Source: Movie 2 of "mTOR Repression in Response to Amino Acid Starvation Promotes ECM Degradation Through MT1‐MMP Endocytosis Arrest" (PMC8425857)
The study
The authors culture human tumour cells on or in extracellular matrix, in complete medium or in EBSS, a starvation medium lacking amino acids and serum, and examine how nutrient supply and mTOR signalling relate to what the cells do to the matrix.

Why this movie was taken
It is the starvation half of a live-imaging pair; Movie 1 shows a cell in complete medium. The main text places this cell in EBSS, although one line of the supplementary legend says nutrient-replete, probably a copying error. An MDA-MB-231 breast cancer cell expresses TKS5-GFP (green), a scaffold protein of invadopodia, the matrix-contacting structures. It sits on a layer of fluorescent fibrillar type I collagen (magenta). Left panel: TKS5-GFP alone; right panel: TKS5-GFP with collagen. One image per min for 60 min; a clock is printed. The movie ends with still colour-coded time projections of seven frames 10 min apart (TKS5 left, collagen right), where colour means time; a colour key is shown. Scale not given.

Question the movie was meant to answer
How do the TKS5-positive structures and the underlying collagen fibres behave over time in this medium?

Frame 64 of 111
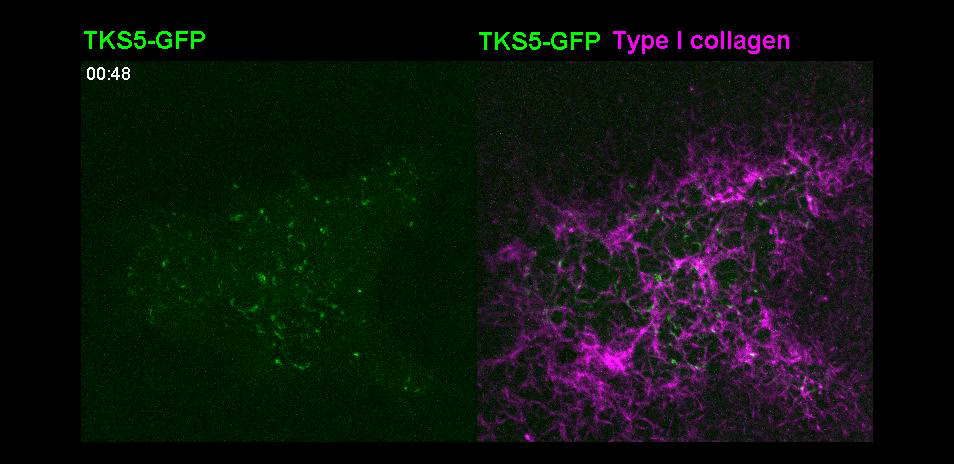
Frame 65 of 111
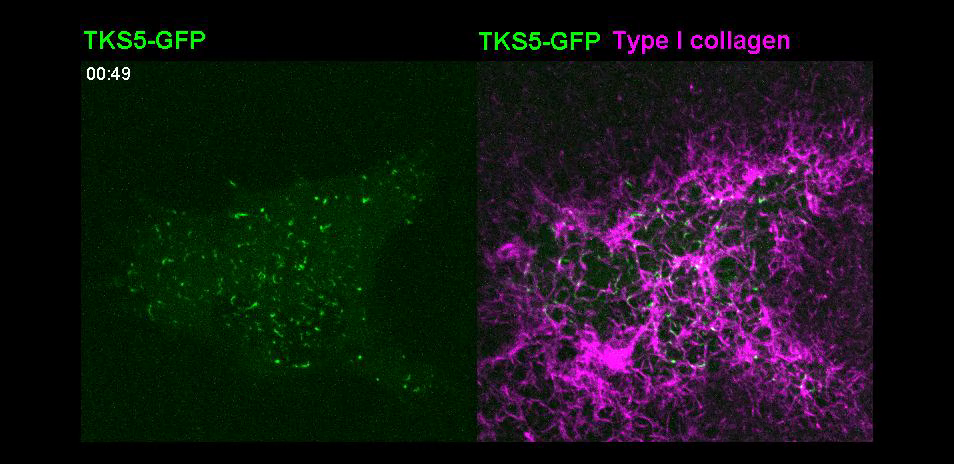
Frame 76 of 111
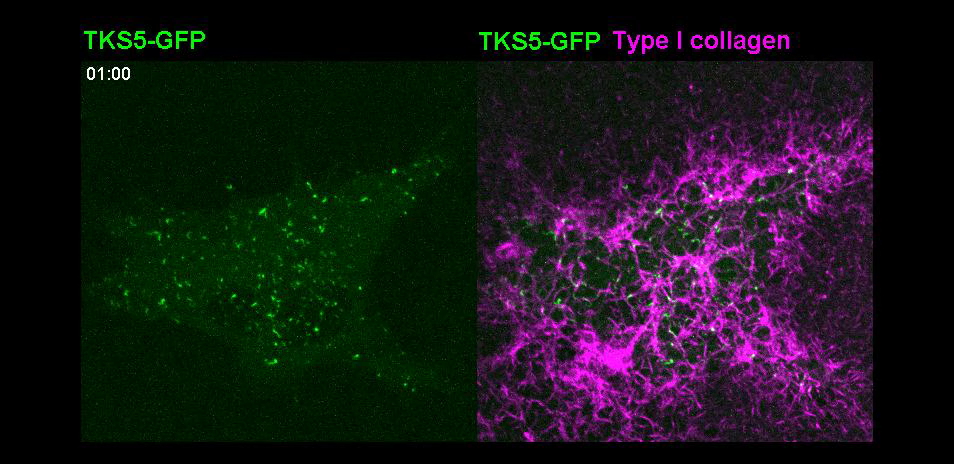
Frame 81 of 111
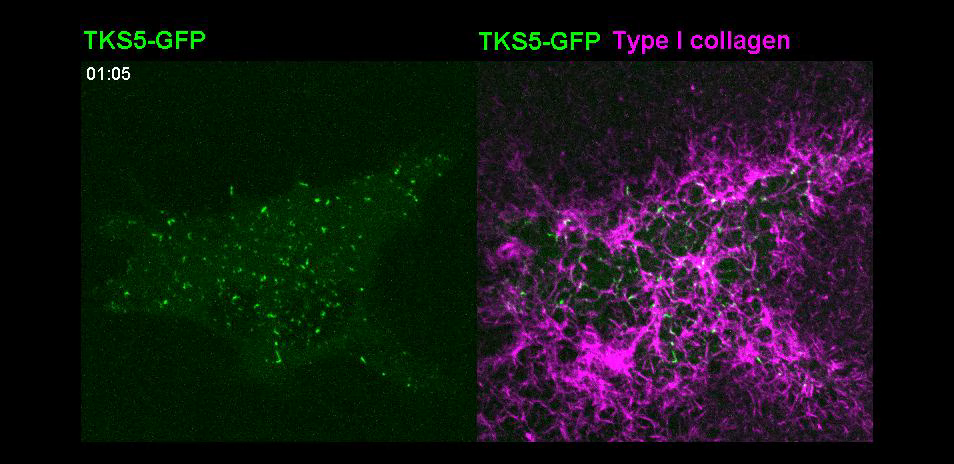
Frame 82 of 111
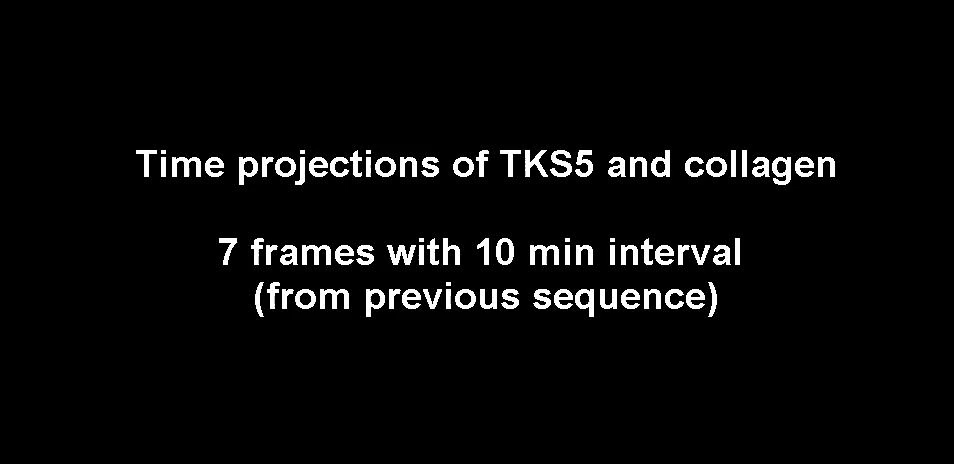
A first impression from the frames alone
The late extension of the cell corners no longer moves collagen as the early extension did. Seen: early on (frames 16-36) the left and upper edges advance and fibres shift outward with them. Between minutes 49 and 60 the left side lengthens again, nearly to the field edge, and the upper-right lobe becomes more pointed, yet the collagen there keeps almost the same layout. Protrusion alone, like TKS5 contacts alone, therefore does not seem enough to move fibres. Inference: the late tips may be thin processes gliding over fibres with little adhesion or branched-actin force. Alternatively, the fibres may already be compacted to a stiff limit, or starvation may progressively uncouple protrusion from matrix pushing. The usual account, in which fibres move because the edge moves, does not cover this.

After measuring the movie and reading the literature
Spreading starved cell gradually stops pushing collagen fibres
As one starved breast cancer cell spreads over loose collagen, each step of edge advance carries fibres along less and less, so that by the end of the hour its upper-right tip extends over fibres that hardly move and its upper-left tip over ground with almost no fibres.

Missing first: there is one starved cell, no usable complete-medium edge measurement, and no adhesion, actin or depth signal. Cause is therefore untested.

What is seen. The first reader noticed that late extensions no longer carried collagen with them. I measured how far fibres at the edge moved outward per unit of edge advance, with drift removed and edge speed matched. At the left and upper right this fell from 0.52 to 0.11 over the hour, whichever threshold defined the cell. It fell early-to-late in 9 of 9 testable edge sectors. Artificial shifts were recovered in the same late regions, so the stillness is real. Over the whole field, patches moving more than 2 px in five minutes fell from 17% to none.

What must change in the description. Most of the fall happens before frame 46, long before the late extension, and between the middle and last periods only 7 of 9 sectors fall further. The upper right rebounds before it falls. The mid-left edge still moves fibres at 0.17. Early coupling was only partial, and some of the apparent shift is collagen brightening ahead of the edge, which also fades. The two late corners differ: the upper-left finger enters ground with 6% fibre cover, so its failure to move fibres says little; the upper-right tip crosses 74% cover that stays still.

Explanation (inferred). The likeliest is ordinary spreading: a fast early edge gathers and carries loose fibrils, and a later edge extends over a settled network. Whether fibres have become anchored or the cell grips less is open. Against anchorage by compaction, sparse patches also lose coupling and dense ones are not consistently harder to move. Thin tips couple poorly throughout, which fits the reader's gliding idea, but broad edges decline as well.

Starvation. In the complete-medium movie collagen motion grows instead, but that is one cell on a different bed, and its edge could not be segmented. Nothing here assigns the decline to starvation.

Source and literature. The paper reports little remodelling in starved cells; Figure 1k is mostly static with coloured rims. Figure S1 adds only fixed cells. I found no time course. PMC2764386 already shows, in fibroblasts, fibre displacement falling after spreading while protrusion continues. What is left is a faster, outward-moving instance in one tumour cell, and a small qualification: fibres at this cell's edge did move in the first half hour.

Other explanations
1. Cell state: adhesion or branched-actin force falls as spreading ends, starved or not. For: decline in every collagen-density and edge-shape class except the weakest-coupled tip class, where it is small; proposed in PMC2764386. Against: untested here; traction usually rises in late spreading of fibroblasts (PMC2581916). About 35%.
2. Starvation progressively uncouples protrusion from matrix. For: whole-field collagen motion grows in the complete-medium movie. Against: one cell per medium; different collagen bed; a large hole outside the GFP cell in Movie 1; no edge coupling measurable there; time in EBSS before imaging not found. About 10%.
3. Thin tips glide over fibres. For: tip-like edges couple poorly throughout (0.12, 0.21, 0.17, 0.19, 0.10). Against: broad edges decline too (0.33 to 0.07), so shape cannot explain the trend. About 7%.
4. Artefact (refocus at frames 63-65, cell above the collagen plane, tracking or mask bias). For: no z-stack; both channels dim at frame 64. Against: most decline is earlier; sharpness largely recovers; shifts recovered; threshold-independent. About 3%.

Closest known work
Nearest: PMC2764386 (passages opened). Ocular fibroblasts in 3D collagen move fibres more during spreading than in the later plateau, although protrusive activity continues; authors suggest lowered adhesion. Same: fibre motion falls while protrusion continues. Different: fibres pulled inward, over hours, in 3D, not tumour or starved cells. Left as new: only that a starved MDA-MB-231 cell on a thin layer shows it within the hour, with outward fibre motion, and measured per unit edge advance.
PMC6814785 (passages opened): MDA-MB-231 invadopodia push collagen fibres by Arp2/3 actin; fibres bundle at the cell edge. Replete cells; no decline with spreading in the passages read.
PMC6310885 (passages opened): fast (5-20 min) then slow (30-120 min) spreading in fibroblasts and cancer cells; no fibre motion in the passages read.
PMC2581916 (passages opened): low traction in middle, high in late spreading of fibroblasts; argues against a simple loss of force.
PMC3382645 (passages opened): muscle cells haul up and compact collagen over hours.
PMC9098560, PMC6946139: search hits, not opened.

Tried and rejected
Tracking failure late: rejected, synthetic shifts recovered. Mask threshold: rejected, same at 6, 8, 10, 12. Slower late edge alone: rejected, speed matched to 3-9 px per 5 min. Local collagen density alone and tip shape alone: rejected, decline within classes. Focus dip as sole cause: rejected, most decline is earlier. Complete-medium edge coupling: attempted; mask area jumps between about 28,000 and 67,000 px and outlines are wrong, so those ratios (-0.06 to 0.30, no clear excess over the starved cell) are not used either way.

